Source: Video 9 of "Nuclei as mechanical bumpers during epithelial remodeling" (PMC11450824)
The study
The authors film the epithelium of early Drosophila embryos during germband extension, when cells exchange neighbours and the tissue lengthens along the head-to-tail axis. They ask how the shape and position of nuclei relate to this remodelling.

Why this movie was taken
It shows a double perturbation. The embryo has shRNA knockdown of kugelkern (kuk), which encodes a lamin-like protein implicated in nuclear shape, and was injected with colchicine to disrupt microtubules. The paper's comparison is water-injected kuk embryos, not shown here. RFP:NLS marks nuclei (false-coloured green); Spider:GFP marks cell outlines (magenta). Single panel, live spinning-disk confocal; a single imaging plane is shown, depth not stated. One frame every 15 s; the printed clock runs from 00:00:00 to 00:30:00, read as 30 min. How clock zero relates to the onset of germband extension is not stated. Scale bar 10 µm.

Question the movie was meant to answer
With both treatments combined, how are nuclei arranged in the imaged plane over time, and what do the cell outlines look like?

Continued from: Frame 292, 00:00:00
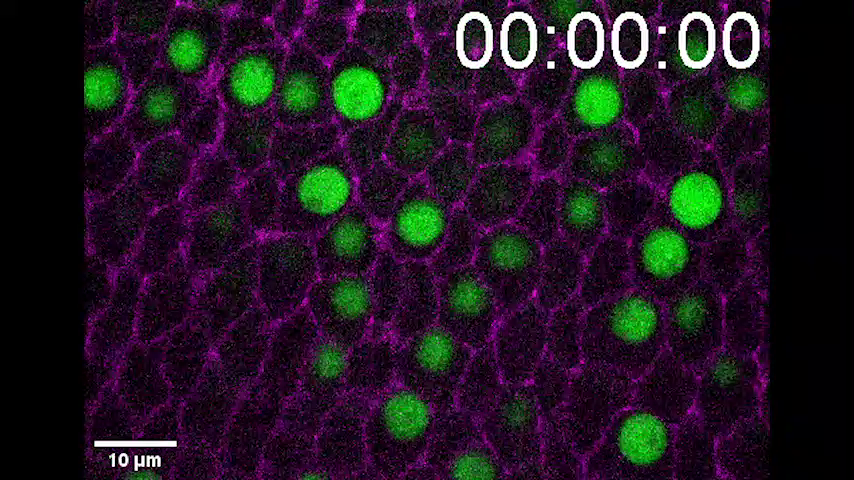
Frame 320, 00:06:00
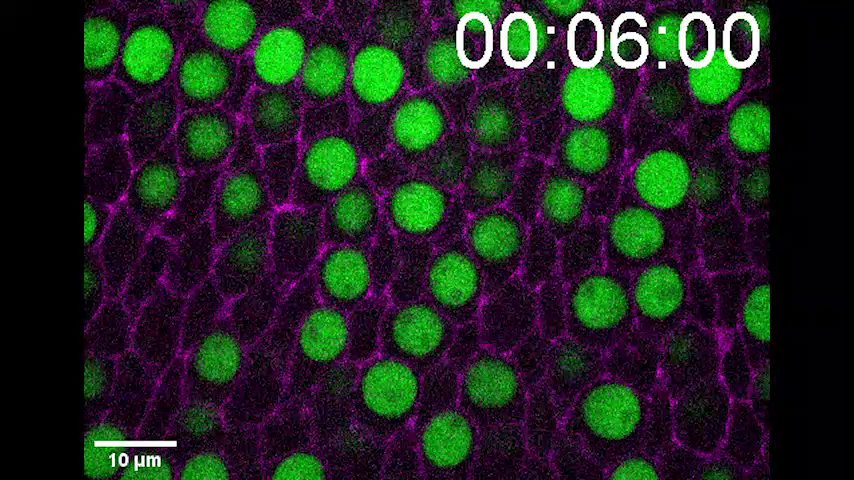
The movie is replaying again, so the epithelium does nothing new, but this pass shows that its nuclei do not all follow one steady shift in depth. Early on, as the sheet drifts, most RFP:NLS sections enlarge together. Later, with drift nearly stopped, neighbours diverge. One dim nucleus beside a broad, bright one strengthens until about 3 min, then weakens without becoming broad, while other nuclei nearby keep enlarging. A nucleus of usual size crossing the plane steadily should show a broad section before leaving, so this one probably approached and then retreated. Local tissue bending or independent movement along the cell could cause that; a dim signal on one nucleus cannot decide.

In the flank of elongated cells, several nuclei emerge gradually, one reaching about 5.5 µm, which supports my view that these cells had nuclei out of plane. Spider:GFP stays continuous there, so these nuclei appear without visible loss of cell boundaries.

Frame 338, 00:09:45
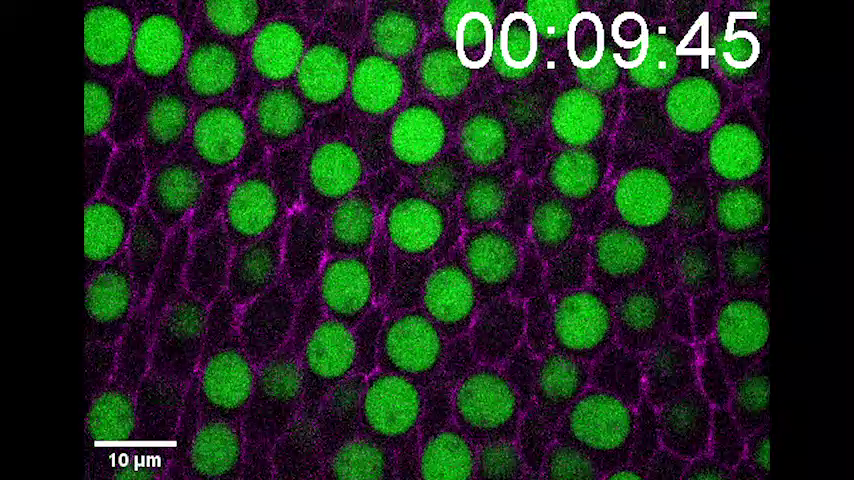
The movie is still replaying, so the epithelium does nothing new, but this pass shows again that neighbouring nuclei take separate courses through the plane. On the compacting flank, the dim RFP:NLS profile beside the broadest nucleus, which had risen and faded once before 06:00, strengthens again until about 07:00 and then fades without ever becoming broad. The next nucleus over swells steadily from about 3 to 5 µm, the broad one barely changes, and new dim profiles emerge in two apparently empty cells nearby. One uniform focus shift cannot produce a repeated rise and fall beside a steady rise, so local tissue bending or nuclear movement along the cell is more likely.

Nuclear outlines also hint at the local strain. On the extending flank several nuclei are oval along the slender cells, whereas on the compacting flank one or two become slightly broader across that direction. These nuclei probably yield to the forces shaping their cells, though the second effect is small and oblique sections could mimic it. Spider:GFP still shows no traceable neighbour exchange.

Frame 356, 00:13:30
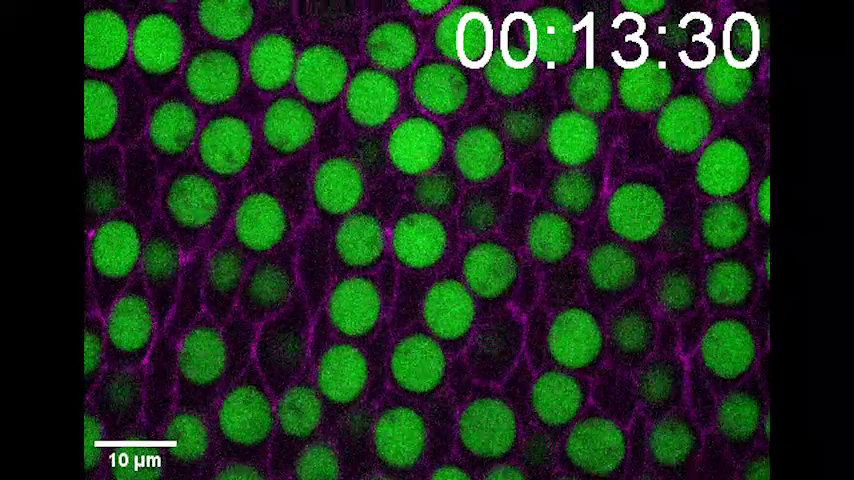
The movie is still replaying, so the epithelium does nothing new, but this pass suggests how little depth change could produce the apparent reshuffling. Toward the far side, one RFP:NLS section shrinks gradually, from about 6 to 5 µm and mostly by 12:15, below a broad nucleus that barely changes. Near the field's edge, another grows steadily from about 4 to 5.5 µm, while a faint profile between them and the largest nucleus nearly disappears.

If these are roughly 7 µm spheres, shifts of about 1 µm or less would suffice, and a nucleus cut near its middle would hardly change. The steady broad neighbour is therefore weaker evidence for independent movement than I implied: slight tilt or drift could carry nuclei lying above and below the plane in opposite apparent directions.

On the extending flank, nuclei emerge gradually while in-plane flow reaches about 4 µm at its leading end. Spider:GFP outlines narrow cells around them but resolves no neighbour exchange.

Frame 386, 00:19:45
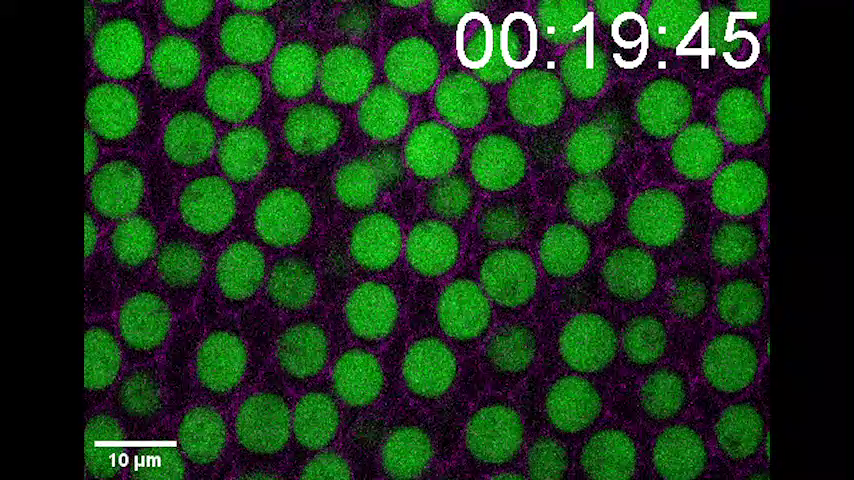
The movie is still replaying, so the epithelium does nothing new, but this pass puts a rough size on the stagger between crowded nuclei. On the trailing side, nuclei are carried about 3 µm with the flow while those just ahead move only 1 to 2 µm. In the narrowing gap, one RFP:NLS profile closes on a sharp neighbour, shrinks steadily from about 15:30, and ends as a blurred remnant roughly 4 µm from it, centre to centre. Round nuclei 6 to 7 µm wide cannot lie that close side by side, so their centres probably differ by about 5 µm in depth, unless the remnant is an off-centre tip of a deformed nucleus.

The 1 µm shifts I proposed could reveal such an offset but not create it. Crowding fits this pair, yet the nucleus on the sharp one's opposite side broadens, and empty-looking cells elsewhere gradually gain nuclei, so tilt may also contribute.

Fading but traceable Spider:GFP shows how cells accommodate this: those gaining a nucleus become broad and round at this depth, while nucleus-free cells are reduced to wedges. On the formerly extending flank, a slender empty cell is withdrawn from between two such cells, which come into contact.

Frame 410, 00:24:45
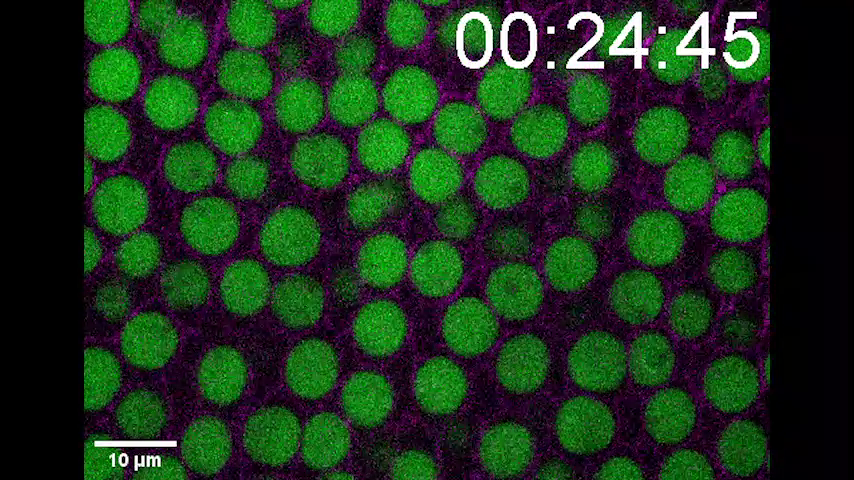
The movie is still replaying, so the epithelium does nothing new, but this pass separates nuclear losses that fit crowding from those that do not. In the compacting trailing half, one nucleus shrinks from about 6 to 5 µm, mostly after 22:15, as its trailing neighbour closes from about 7.4 to 6.3 µm. Near the far edge another shrinks similarly as the nucleus ahead closes from about 9 to 7.5 µm. Yet a mid-field nucleus fades gradually while its nearest neighbour keeps its distance, so tilt, drift or independent movement is also needed.

Of the two overlapping pairs, one loses its blurred partner, but the other persists, both members dimming and softening together as if leaving the plane.

A few RFP:NLS sections contain a small darker spot, perhaps a nucleolus, which would fit interphase. Weak Spider:GFP outlines still enclose the broad nuclei, with small wedges between them; no further neighbour exchange is evident.

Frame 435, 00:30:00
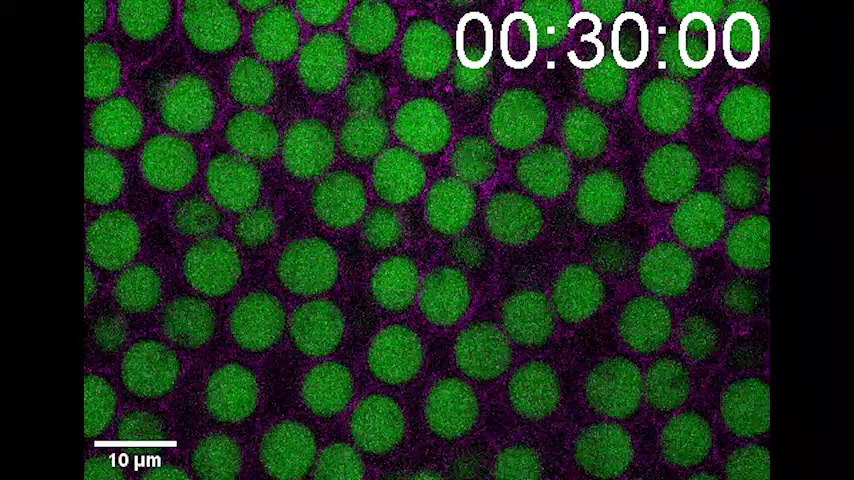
The movie is still replaying, so the epithelium does nothing new, but this pass shows adjacent nuclei overlapping more as the trailing flank compacts. Near the trailing edge, a dim RFP:NLS profile closes on a broad nucleus from about 4.6 to 3.7 µm and ends as a smudge on its rim. The dim nucleus therefore probably lies partly above or below the broad one.

I wrote that crowding could push out two nearby nuclei, but their courses differ: the larger shrinks steadily, whereas its small neighbour dims until about 27:30, then holds or recovers slightly. The broad nucleus ahead of them has a flattened, faintly notched face early on, then becomes slightly longer than wide, so contact or cell strain probably deforms it.

Across the field, most broad nuclei barely change while grazed ones diverge: about half fade and several enlarge. A small shared shift would explain this only if grazed nuclei lie on both sides of the plane; otherwise neighbouring nuclei must be moving separately.

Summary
In this single-layered epithelium each tall cell holds one nucleus. From other work, junctional myosin drives neighbour exchange, and nuclei start in a common apical plane and disperse in depth with the help of microtubules [PMC12697561]; Kugelkern influences nuclear shape. With both perturbed, nuclei lie at different depths from the first frame: at 00:00 only about 30 show RFP:NLS sections, many dim. By 06:00 many sections broaden as the sheet drifts and narrows by about a tenth, without matching extension. From 06:00 to about 13:30 it keeps narrowing while one flank extends by about 7 to 9% per interval; cells there are drawn out and many nuclei oval. By about 19:30 narrowing slows and extension stalls. To 30:00 the sheet compacts along its flow, and one flank also widens by about 8%. More than twice as many nuclei now show, the largest about 7 µm across, and the plane becomes crowded, yet they remain staggered and a few overlap. Shifts of tissue relative to the plane probably explain much of the early gain. Some nuclei leave the plane and return beside neighbours that hardly change, so part of the reshuffling is probably local.

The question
Largely answered. Nuclei never form one level layer: broad, dim and absent sections sit side by side throughout. Their sections nevertheless fill more and more of the plane, from under a tenth of its area at 00:00 to over 40% at 30:00. In the paper's companion movies that share falls in the control and kuk-only embryos and falls only slightly after colchicine alone, so crowding here fits impaired dispersal, although imaging depths may differ. Most nuclei stay smooth and round, unlike the lobed nuclei of the control and colchicine-only movies. Spider:GFP shows a continuous mosaic of uneven cells: broad, rounded cells around large nuclei and slender, nucleus-free profiles between them. The outlines weaken after about 10 min but can be followed to 30:00, when nucleus-free profiles are mostly small wedges between swollen cells. One plane cannot give true nuclear depth, and without the water-injected kuk embryo the movie cannot show what colchicine adds.

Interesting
1. Nuclei seem to compete for space in the plane. One far-flank nucleus is broad at 06:00, only about 4 µm across at 10 to 14 min and over 6 µm by 24:00, beside a neighbour that stays broad; another dim one rises and fades twice before 11:00. Overlapping pairs with centres about 4 µm apart imply depth offsets near 5 µm. Crowding is a likely cause, but local tissue bending could contribute. Test: time-lapse z-stacks, relating each nucleus's depth to its neighbours'.

2. Nuclei become oval along drawn-out cells (most broad ones on the extending flank at 13:30, few by 30:00), so they can deform under cell strain even with Kugelkern reduced. Moderately sure, since oblique cuts could mimic this. Test: 3D segmentation, then laser cuts of junctions to see whether nuclei round up.

3. Nuclei may widen their cells at this depth and displace empty neighbours: between about 12:45 and 20:15 a slender nucleus-free cell is withdrawn from between two cells whose nuclei are filling the plane, and these come into contact. Low confidence in the cause, since tilt could produce the same slice. Test: 3D cell outlines, with microtubule loss verified, because some perinuclear microtubules survive colchicine [PMC12697561].

